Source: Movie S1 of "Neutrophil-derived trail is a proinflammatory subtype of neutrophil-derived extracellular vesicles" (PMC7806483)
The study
The authors isolate neutrophils from the blood of healthy male volunteers, expose them to various stimulators (bacterial products, danger signals, cytokines, chemical compounds), and compare extracellular vesicles obtained under two conditions: on a fibronectin-coated surface and in an uncoated dish.

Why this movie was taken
It is part of the basic description of the fibronectin condition. Live neutrophils were loaded with Cell Tracker Green (green, a general dye filling the cell, not a marker of a particular structure), placed in a μ-slide chamber pre-coated with fibronectin (5 μg/mL), and imaged by fluorescence microscopy at 37 °C, 5% CO2, for 1 hour. A title card names the first stimulus, fMLP (a bacterial-type peptide; 1 μM in the methods). The legend says various stimulators were used, so further segments with other stimuli probably follow, but their order is not known. Frame interval and scale are not stated. The playback has many repeated frames.

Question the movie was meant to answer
How do neutrophils on fibronectin behave after stimulation, in shape, position and the distribution of green signal, and does this differ between stimuli?

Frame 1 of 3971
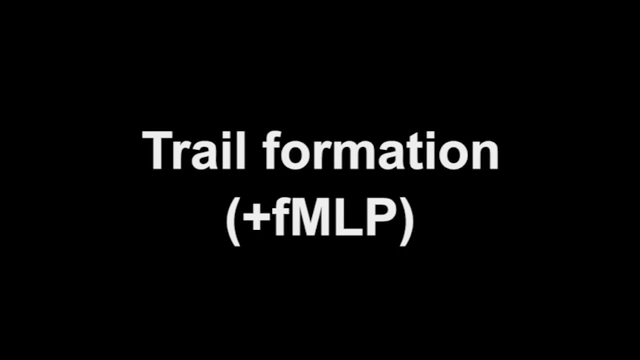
Human neutrophils are short-lived blood leukocytes that leave vessels and crawl through tissue toward infection. From other work, fMLP, a formylated peptide like those bacteria release, binds the Gi-coupled receptor FPR1. The signal drives Rac-dependent actin assembly into a broad leading edge, while RhoA and myosin II contract the rear, the uropod. It also activates integrins, including β2 (Mac-1) and β1 types, which can grip the fibronectin coating. A crawling cell must keep making adhesions in front and releasing them behind; where the rear holds on too firmly, its membrane can be drawn into tethers that break off as vesicles. Because the peptide is presumably uniform in the chamber, I would expect random, faster crawling (chemokinesis) rather than directed migration.

Cell Tracker Green fills the cytoplasm, so it will report cell shape and position, and any cytoplasm-containing material left behind. It will not identify membrane or a specific organelle, and very thin tethers may be too dim to see.

No cell is visible yet: this is a title card announcing "Trail formation (+fMLP)". The authors' word "trail" predicts deposits behind moving cells, but whether they form, and whether from the uropod, remains to be seen.

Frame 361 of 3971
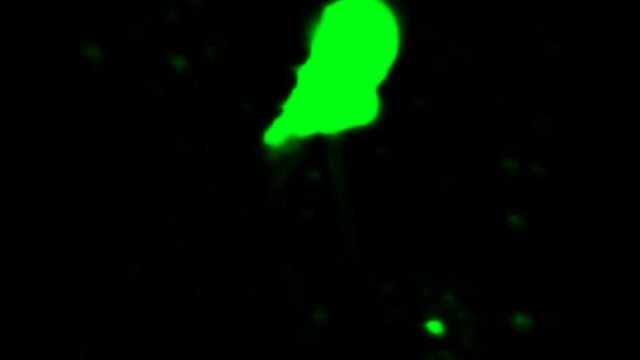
The neutrophil crawls away from a point its rear has not released, drawing its trailing membrane into a long, cytoplasm-containing tether. Early on the cell has two competing lobes and a short tether with bright swellings. One front wins and the body moves off, but then stalls, rounding up and shrinking its outline while it stays almost in place. It respreads, repolarises and advances again until its leading end leaves view. The anchored bright spot stays put throughout, probably held by integrins on fibronectin.

As the tether lengthens, it dims to roughly a tenth of its earlier brightness, so cytoplasm has probably thinned or drained from it. It can still just be followed to the anchor, so the bright spot there is not yet a separate remnant. The tether was straight, as if taut, then became kinked and bowed, while its near end swung with the cell. It is therefore probably attached only in places, or slack.

A second rear corner now tapers into a faint tail, so more than one site resists retraction. The fainter fixed specks were present from the start, so their origin is unknown. Saturation hides dye distribution inside the body.

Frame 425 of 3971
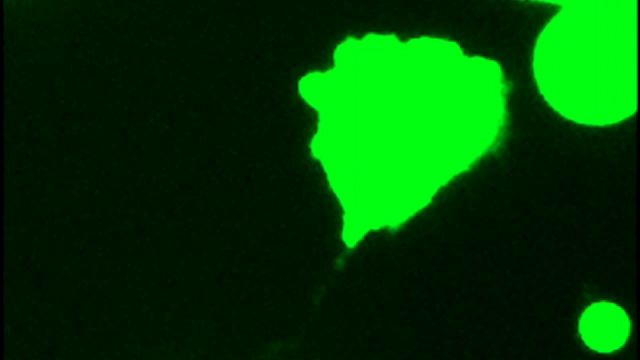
The movie has switched to different neutrophils, now under LPS, so nothing here continues the fMLP cell. From other work, LPS acts through CD14 and TLR4/MD-2 rather than a chemoattractant receptor. It primes neutrophils and raises Mac-1 activity and adhesion, but gives little direct steering.

The central neutrophil is already polarised: a broad, scalloped margin, probably several actin-driven protrusions side by side, lies opposite a body that narrows to a point. From that point runs a faint, kinked, uneven strand containing dye. It resembles the fMLP tether, so a rear that stays attached while the front pulls away is the likely cause, though neither movement nor the strand's formation has been shown yet.

The large round neighbour looks unspread, so cells probably differ in adhesion or activation. The much smaller round body could be a cell fragment or a rounded cell. The brighter background suggests different display settings, so tether brightness cannot be compared between stimuli.

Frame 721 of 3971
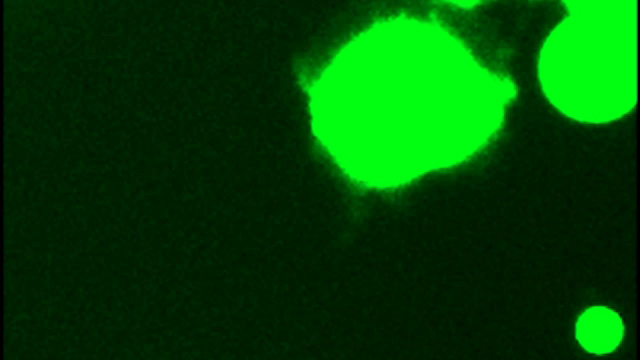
Under LPS, this neutrophil spreads and then gathers its cytoplasm back instead of crawling away. It quickly loses its scalloped front and pointed rear, advancing out of view at the front while the rear shortens. The front then withdraws more slowly, and the cell's outline shrinks by about a third from its widest, leaving a rounder, largely unpolarised body. Protrusion has probably given way to cortical actomyosin contraction, with adhesions holding it in place.

A dim fringe lies where the broad body had been, and a faint streak extends toward the old rear tip. These could be thin lamella and retraction fibres still gripping fibronectin. Blurring or dye fading would exaggerate the shrinkage in thin regions, although the round neighbours barely change.

The long strand belongs to the early advance. As the rear draws back by about a seventh of the cell's width, the strand's beads travel with it, away from a distant patch that stays put. This fits a rear being pulled off its anchors, although how the strand began remains unseen. The strand then fades, consistent with thinning or draining; neither breakage nor vesicle release is resolved.

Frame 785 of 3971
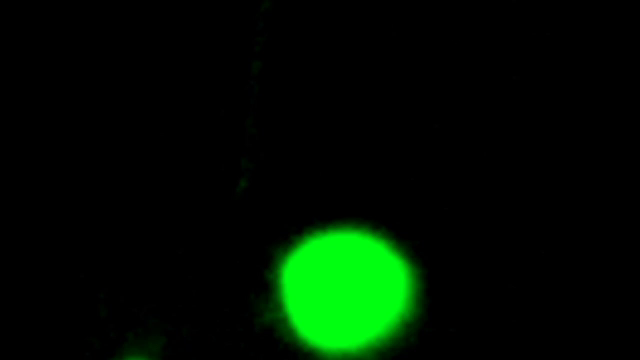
The movie has moved to different neutrophils, now exposed to C5a, so the LPS cell's contraction ends there without a further outcome. C5a is a complement fragment released where complement is activated. From other work, its receptor C5aR1 is mainly Gi-coupled, like FPR1, so I would expect polarisation and crawling closer to the fMLP response than to LPS.

This neutrophil has not visibly polarised: its body is nearly round, with only a faint fringe on one flank, perhaps thin lamella or out-of-focus dye. It may be weakly spread, or between protrusions.

A thin, beaded strand lies apart from it, running out of view and ending in a slightly brighter spot. Dye in the beads suggests cytoplasm pinched into swellings, as when a membrane tube pearls, or a row of separate fragments. It was there at the segment's start, so its parent cell is unknown; a neutrophil outside the field may still hold it. The darker background could hide fainter connections.

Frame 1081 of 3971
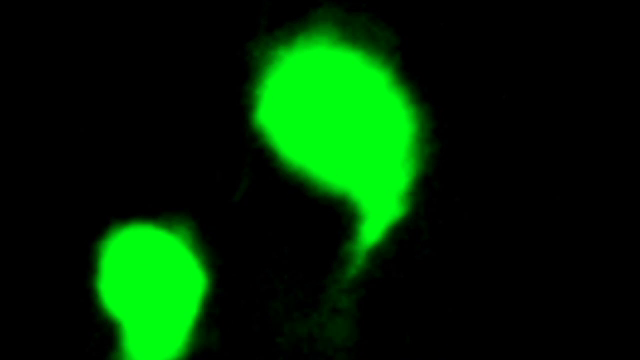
Under C5a, this neutrophil goes from indecisive shuffling to polarised crawling, ending a little more than one cell width from where it began. It first shifts back and forth, staying mostly compact, then sends out two lobes at an angle. The one edged by dim, probably thin lamella wins, and the body flows into it while the side lobe is withdrawn. As in the fMLP cell, Rac-driven fronts probably compete until one dominates and myosin II contracts the rest, fitting the expected C5a response and suggesting the round shape was a pause between protrusions.

The rear lags, tapering from a blunt stalk to a pointed tail with a faint strand. Diffuse weak signal behind it overlies ground the cell had occupied, so retraction fibres or residual cytoplasm are likely; detachment is not shown. The neighbour also advances and narrows behind.

The older strand flickers in brightness but neither moves nor steadily fades while the cells travel, so it is probably stuck to fibronectin. Late on, the advancing neutrophil spreads lamella over its upper part, leaving only its free end visible. Its parent remains unknown.

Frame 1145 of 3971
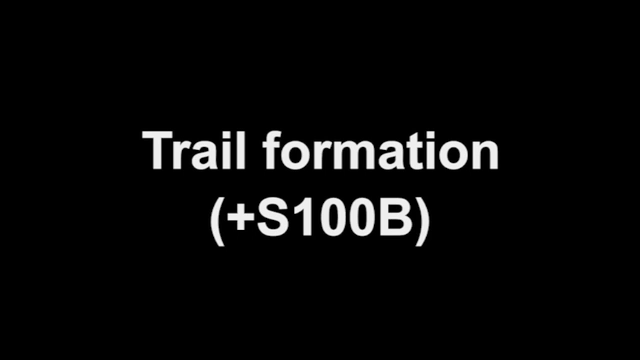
The C5a segment ends with its neutrophil's rear still tapering into a faint tail, so whether that tail broke off or was pulled back in is not shown. No cell is visible now; a title card announces S100B.

S100B is a calcium-binding protein, abundant in astrocytes, that acts as a danger signal when damaged or stressed cells release it. From other work, it signals mainly through RAGE, which is not a G-protein-coupled chemoattractant receptor. RAGE can reach the cytoskeleton through the formin mDia1 and Rac1/Cdc42, and it activates NF-κB, so S100B could promote both protrusion and adhesion. I would guess weaker or slower polarisation than with fMLP or C5a, but this is uncertain.

The card again says "trail formation", so the authors regard trails as shared across stimuli. If so, the common cause may be adhesion to fibronectin combined with crawling, rather than any one receptor; no unstimulated cells have yet been shown to test this.

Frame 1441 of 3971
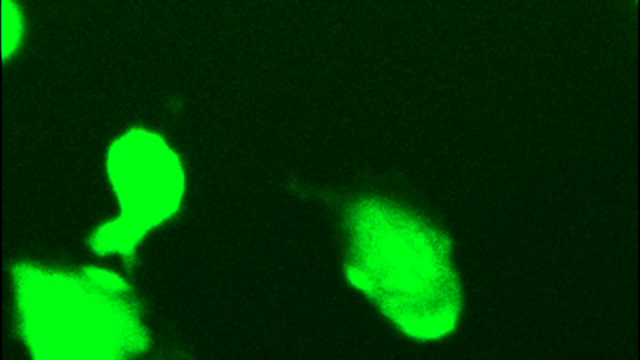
Under S100B, the neutrophil draws out a tether while it crawls, then almost stops and spreads. At first its rear carries a bulb on a narrow neck, pointing to a faint distal spot. As the body advances more than a cell width, the bulb's cytoplasm runs into a broad tail, and the tail thins to a tether. Most of the segment's travel belongs to this early phase.

The tether's far stretch then disappears while the spot stays as a faint, isolated patch. The remaining end shortens toward the cell and dims. The patch is thus a likely remnant of this cell, probably gripped by integrins, although a neighbour also brushes it, and rupture and thinning below detection look alike.

The cell's scalloped front gives way to shifting lobes, then one narrower leading end. Its body broadens and becomes patchily dim while neighbours remain saturated, perhaps because it flattens or loses dye; rising display brightness may exaggerate the broadening.

The nearby neutrophil mostly stays put, withdrawing one narrow process and extending another that bends and forks, so protrusion alone does not produce a trail. The larger neighbour spreads and reshapes.

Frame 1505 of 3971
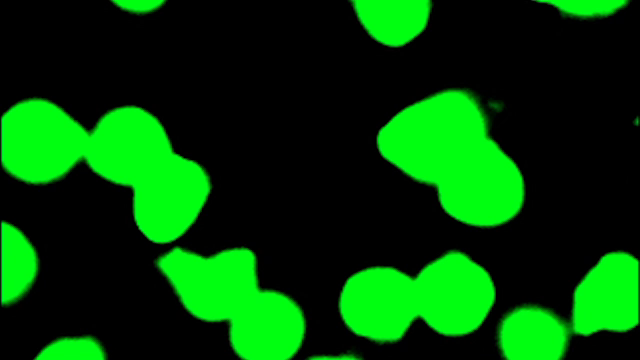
The movie has moved to other neutrophils, now under HMGB1, so the S100B cell's remaining tail has no visible outcome. HMGB1 is a nuclear chromatin protein that dying cells release as a danger signal. From other work, it acts through RAGE, TLR2 and TLR4, and when bound to CXCL12 it promotes migration through CXCR4. It could therefore resemble LPS or S100B, activating adhesion with little steering of its own.

These neutrophils touch in pairs and short chains. Mac-1 and L-selectin–PSGL-1 can hold activated neutrophils together, but dense settling would look the same. Saturated dye merges neighbours; the doublets are not evidence of fusion, and mature neutrophils do not divide. Most cells are round, so probably weakly polarised, while a few have angular corners that suggest early protrusions or points of grip.

A faint speck beside one pair might be left-behind cytoplasm, but its origin is unseen. No long tether is visible, although the black background could hide dim ones.

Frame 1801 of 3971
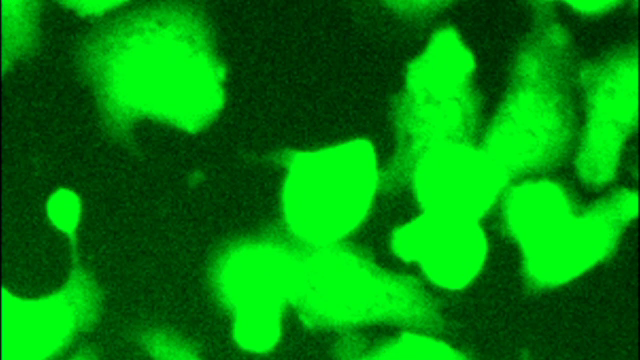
Under HMGB1, the mostly round neutrophils polarise and crawl, and several draw out trailing processes. Some initial pairs come apart quickly, another only after long contact, while one pair stays together and becomes the core of a new cluster. Contacts therefore range from transient to lasting.

One neutrophil stretches a broad rear into a long, bent tail as it joins a cluster. The tail narrows and shortens toward the body, and its far end leaves a small, round, dye-filled spot that holds its place after the ground between has gone dark. This is probably cytoplasm gripped by integrins on fibronectin; rising display gain makes the spot easier to see, but would not empty the gap. Scission itself is not resolved.

Another neutrophil first bears a rear knob, then pulls away, and the neck narrows into a thin tether. The bright bulb creeps after the cell, so it is weakly held and under tension. It is far larger than the beads seen earlier, resembling a displaced piece of uropod; it remains connected, so release is not shown.

A third rear fades in place as its body shifts sideways, suggesting slow de-adhesion.

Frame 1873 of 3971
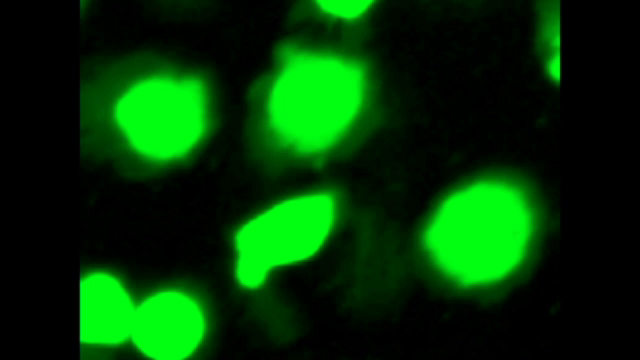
The movie has moved to different neutrophils, now under TNFα, so whether the HMGB1 cell's bulb broke off or was pulled back in remains unknown. TNFα is an inflammatory cytokine acting through TNFR1 and TNFR2, not a chemoattractant receptor. From other work, it makes neutrophils on fibronectin grip and spread through β2 integrins and release oxidants, often at the expense of migration. I would therefore expect firm spreading, with displacement modest and trails dependent on whether cells still crawl.

Several neutrophils have a rounded bright body within a broad, dim, uneven skirt, probably thin lamella spread around a thick centre, although out-of-focus light would add to it. A touching pair lacks this skirt and looks less spread. One compact, angular cell bears a knob, resembling a uropod, but its direction of travel is unseen.

Faint patches beside that cell and beyond its knob could be thin cytoplasm left on the substrate. They were present at the segment's start, so their origin is unknown.

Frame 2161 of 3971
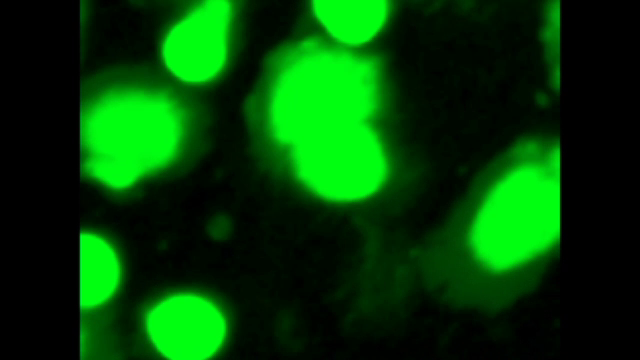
Under TNFα, the compact neutrophil crawls up to a spread neighbour and stays against it, drawing a tether from its rear. The knob proves to be its trailing end: it flattens into the body as the cell reshapes, leaving a pointed rear joined by a thin strand to the faint patch beyond it. That patch therefore probably belongs to this cell, held by integrins on fibronectin. The strand swings with the rear, thins, then disappears as the rear rounds up, and the patch becomes barely detectable. Retraction, drainage and scission all remain possible.

The broadly spread cells mostly hold their ground, fitting the expected TNFα-driven adhesion. One shifts its thick body sideways while its dim skirt remains behind, suggesting that lamella stays attached as cytoplasm moves forward. The touching pair separates, so that contact was weak. The other faint patch persists without a parent. Small specks appear only briefly, so they may be drifting rather than newly released vesicles.

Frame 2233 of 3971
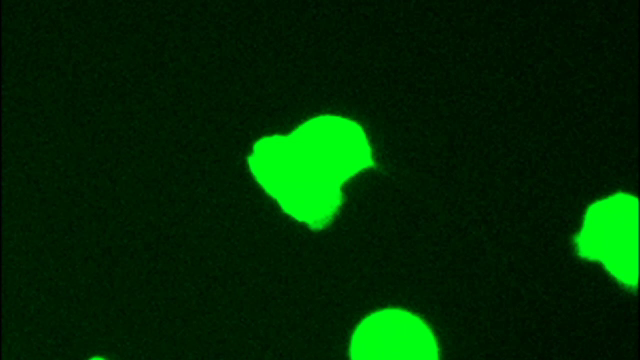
The movie has moved to different neutrophils, now under IFNγ, so the TNFα cell's faint remnant has no further visible outcome. IFNγ is a lymphocyte cytokine. From other work, its receptor signals through JAK1/JAK2 and STAT1, and most known effects on neutrophils, such as more FcγRI and a primed oxidative burst, need gene expression over hours. Within a one-hour recording I would expect little direct drive to crawl, so early shape changes may owe much to fibronectin itself.

The central neutrophil is nevertheless already irregular, with several lobes and a sharp corner that continues into a very faint, short thread. The inward-curving edge between that corner and the neighbouring lobe suggests contractile cortex pulled taut between two gripped sites. The thread could be the start of a tether or a retraction fibre, but the direction of travel is unseen. One neighbour remains round, probably unspread, while another has a small pointed flank, so responses again vary between cells.

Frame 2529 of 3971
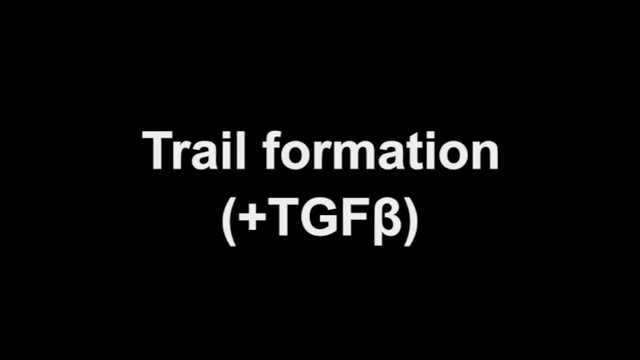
Under IFNγ, the central neutrophil keeps protruding but travels only about a third of its own width, because one corner stays pinned. Early on, that corner swells into a dye-filled beak along its thread, which is soon withdrawn. Lobes push out and retract on the sides away from the corner, until one narrower protrusion persists and elongates the cell. Actin-driven fronts are therefore active, but probably cannot overcome integrin grip on fibronectin. The scooped edge beside the corner deepens, fitting contractile cortex strung between gripped sites. In the second half the corner gives ground by about a fifth of a cell width, while its faint thread varies without steadily lengthening. This is a retraction fibre or early tether, with no detached remnant shown.

The angular neighbour spreads, then its bright body recedes out of view, leaving a dim, streaky margin that may be thin lamella and retraction fibres. The round cell hardly changes, so IFNγ alone does not ensure activation. The brief ring and spot are probably drifting material.

TGFβ is announced next. From other work, reports conflict: early studies found attraction at very low doses, a later test found no chemotaxis (PMC10490904), and another found faster undirected movement (PMC13634241). Random crawling is plausible.

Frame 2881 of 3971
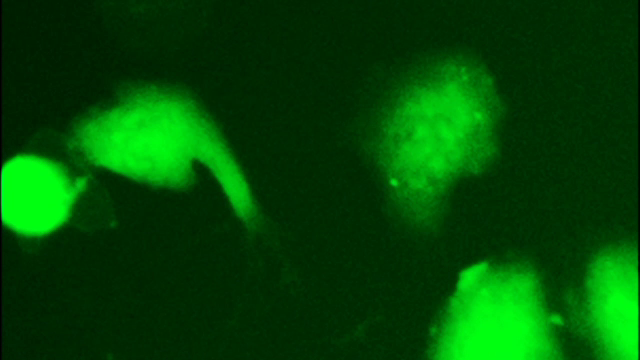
Under TGFβ, two initially round neutrophils polarise and crawl, trailing branched rear attachments, while a third stays put. The central cell sets off one way, leaving a dim, frayed patch behind, then swings round and heads the opposite way, with fine fibres holding its rear near that site. Competing lobes then merge into a broad front beside a neighbour, while the rear stretches into a forked tail. That front does not last: the cell probably repolarises again, as a new lobe expands near the old tail and the former front is drawn in. The body becomes dim and mottled, consistent with flattening, dye loss or bleaching.

A second neutrophil spreads two ways before one front wins. It crawls toward the stationary cell, narrowing its rear into a thick tail with faint fibres along its path. These are probably integrin-held, but scission is not shown. The stationary cell keeps a thin, veil-like margin, so protrusion again occurs without travel.

A small dye-filled body, present from the start and joined to no visible cell, opens into a faint ring and then a branching, shifting thread. It could be a vesicle or a platelet, so not every thread is a fresh trail. The crawling, with its reversals, fits undirected movement, though fibronectin alone could contribute.

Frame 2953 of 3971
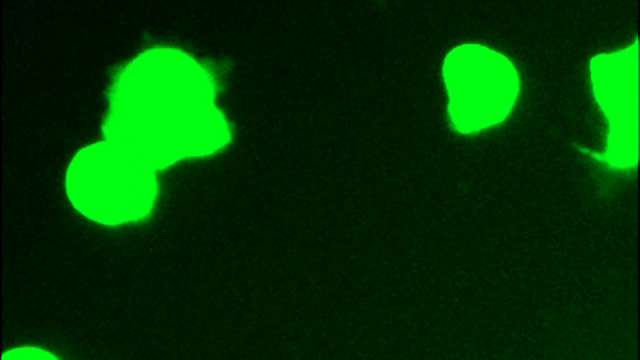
The movie has moved to different neutrophils, now under L-NAME, so the TGFβ cells' forked tail and dim fibres have no further visible outcome. L-NAME inhibits nitric oxide synthases rather than activating a receptor, so it tests whether the cells' own nitric oxide restrains them. From other work, blocking NO synthesis raises leukocyte adhesion to vessel walls through β2 integrins, but effects on crawling vary and NO output by human neutrophils is disputed. I would guess firmer grip, with little steering.

The neutrophils start out varied. One of a touching pair has a ragged, dim fringe, probably thin lamella or ruffles, and an angular corner; its rounder partner looks less spread. A separate compact cell has a shallow dent. Another has a scooped edge between two corners, suggesting cortex pulled taut between gripped sites; its lower corner carries a short spike, with a faint patch nearby. These could be retraction fibres or thin cytoplasm, but their formation was not seen. No long tether is visible.

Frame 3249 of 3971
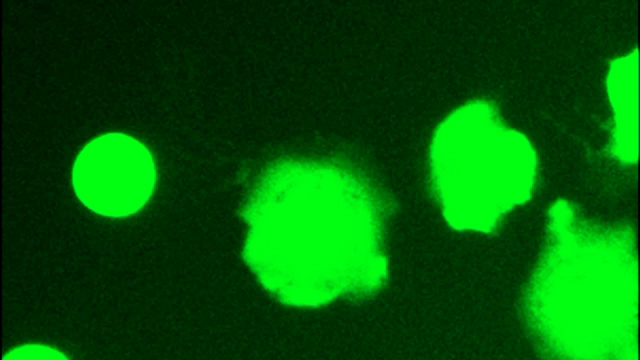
Under L-NAME, one neutrophil of the touching pair pulls free, crawls quickly, then stalls and spreads. As its front advances, its rear narrows into a fan of fine fibres over the ground it has left. The fringe I read as lamella or ruffles was therefore on the trailing side, and probably included retraction fibres. The cell meets the compact neighbour briefly, turns, and finally flattens into a broad, dim-edged body, as if directional protrusion has given way to spreading in several directions. Its fibres stay along the former path while fading, probably held by integrins; scission is not resolved. Small dark spots in the body could be vacuoles or organelles that exclude dye.

The partner briefly grows a corner, then rounds up. Another neutrophil enters and spreads, with a small knob whose role is unclear. The scooped cell retreats slightly from its spike, leaving a thin, branched strand, which supports a retraction-fibre origin.

Grip and spreading fit my guess, but crawling is not blocked, and without untreated cells L-NAME cannot be credited.

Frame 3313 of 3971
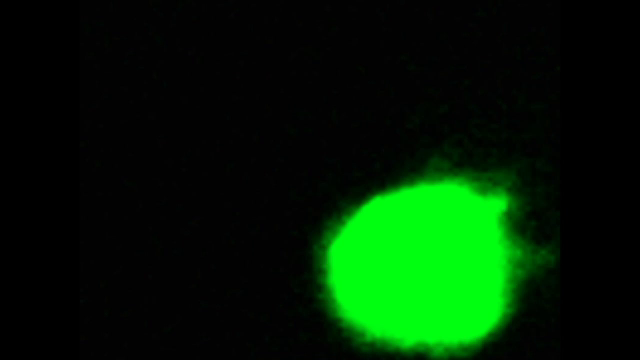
The movie has moved to a different neutrophil, now under PMA, so the L-NAME cells' fading fibres have no further visible outcome. PMA mimics diacylglycerol and switches on protein kinase C directly, bypassing surface receptors. From other work, this strongly activates β2 integrins, spreading and the NADPH oxidase, and usually suppresses polarised crawling. I would therefore expect a firmly spread cell with little travel, so any trail may come from local retraction rather than migration. PMA also induces NETs, but usually over hours, and this dye does not mark DNA.

This neutrophil starts out broad and largely unpolarised, with a smooth, rounded edge except for one small corner. Dim wisps extend from the flank bearing that corner and from the adjoining edge. They could be thin lamella or retraction fibres held on fibronectin, but their formation was not seen. The fainter halo around the rest may be out-of-focus dye, and saturation hides how thick the body is.

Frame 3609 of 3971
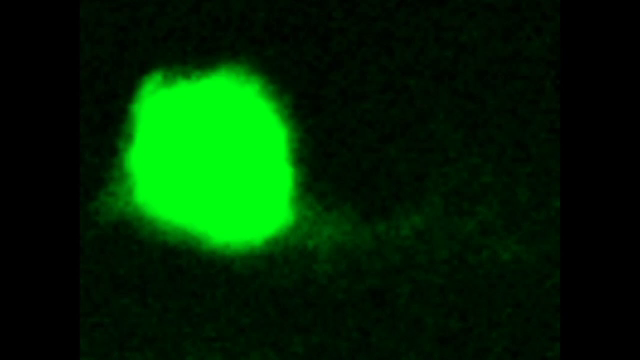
Under PMA, the neutrophil polarises and crawls by about 1.3 times its own width, so my expectation of a spread, stationary cell fails here. The front first reaches out to a point while the rear corner holds, stretching the cell. That point then rounds into a broad front, and the rear is drawn in more unevenly. The wisps I could not assign in the last note fan out behind this narrowing rear, so they probably include retraction fibres gripping fibronectin through integrins.

The rear next pulls into a short, bent tail that thins to a curved strand. Bright swellings come and go at the tail's neck, one of them joined to the body's tip, so cytoplasm here probably pulses in and out rather than simply being left. Only a diffuse, dim streak now follows the cell along ground it has left; scission is not resolved, and the brighter background limits comparison. The body ends up rounder, with a new dim wisp near its front, perhaps lamella.

PKC activation probably strengthens grip without abolishing front–rear contractility, although PMA may not yet have acted fully. Several specks drift through, one crossing the wisps behind the rear, so a bright spot there is not proof of a shed vesicle.

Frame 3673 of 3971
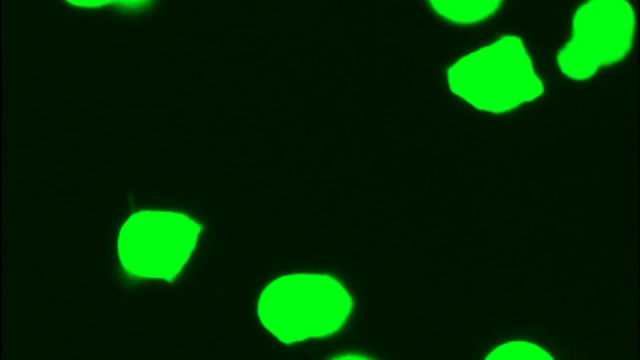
The movie has moved to different neutrophils, now under IL-4, so the PMA cell's dim streak has no further visible outcome. IL-4 is a type 2 cytokine that signals through IL-4Rα, JAK1/JAK3 and STAT6, not a chemoattractant receptor. From other work, it can restrain neutrophil migration and NET release, although cytoskeletal changes in human neutrophils have also been reported. I would therefore expect little direct drive to crawl, with fibronectin contributing much of any grip or shape change.

Several neutrophils are already angular. Fairly straight edges between their corners suggest contractile cortex pulled taut between integrin-held sites. One such cell bears a very faint, short spike away from its two sharp corners, which could be a retraction fibre or a filopodium; its formation was not seen. A rounder neighbour has one small corner, so is probably less spread. A two-lobed body could be one cell with a uropod-like knob, or a small cell touching a larger one, since saturation hides any boundary. No long tether is visible.

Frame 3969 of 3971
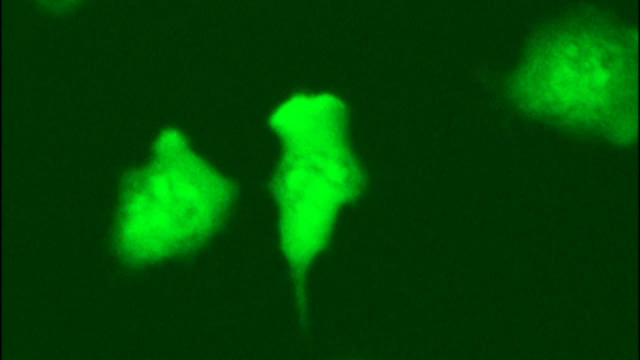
Under IL-4, the central neutrophil polarises and crawls away from a fixed rear, so my expectation of little crawling fails for this cell. It first elongates quickly, withdrawing a side lobe, with a dye-filled knob remaining near its former edge. The knob's neck narrows, then the knob gives way to a thin tail whose tip hardly moves as the body creeps forward and the front is repeatedly remodelled. This directly shows a tail forming between an advancing body and an anchored rear, probably gripped by integrins. The knob's cytoplasm probably thinned or drained; scission is not shown.

The left neighbour spreads and reshapes with little travel, while another flattened cell remains as its brighter companions leave view. The cells become dim and mottled, probably through bleaching or dye loss plus flattening.

Across the movie, trailing attachments appear under very different stimuli, favouring adhesion plus rear retraction as a shared mechanism. Without unstimulated cells, neither stimulus dependence nor differences in strength can be judged, and vesicle release is never resolved.

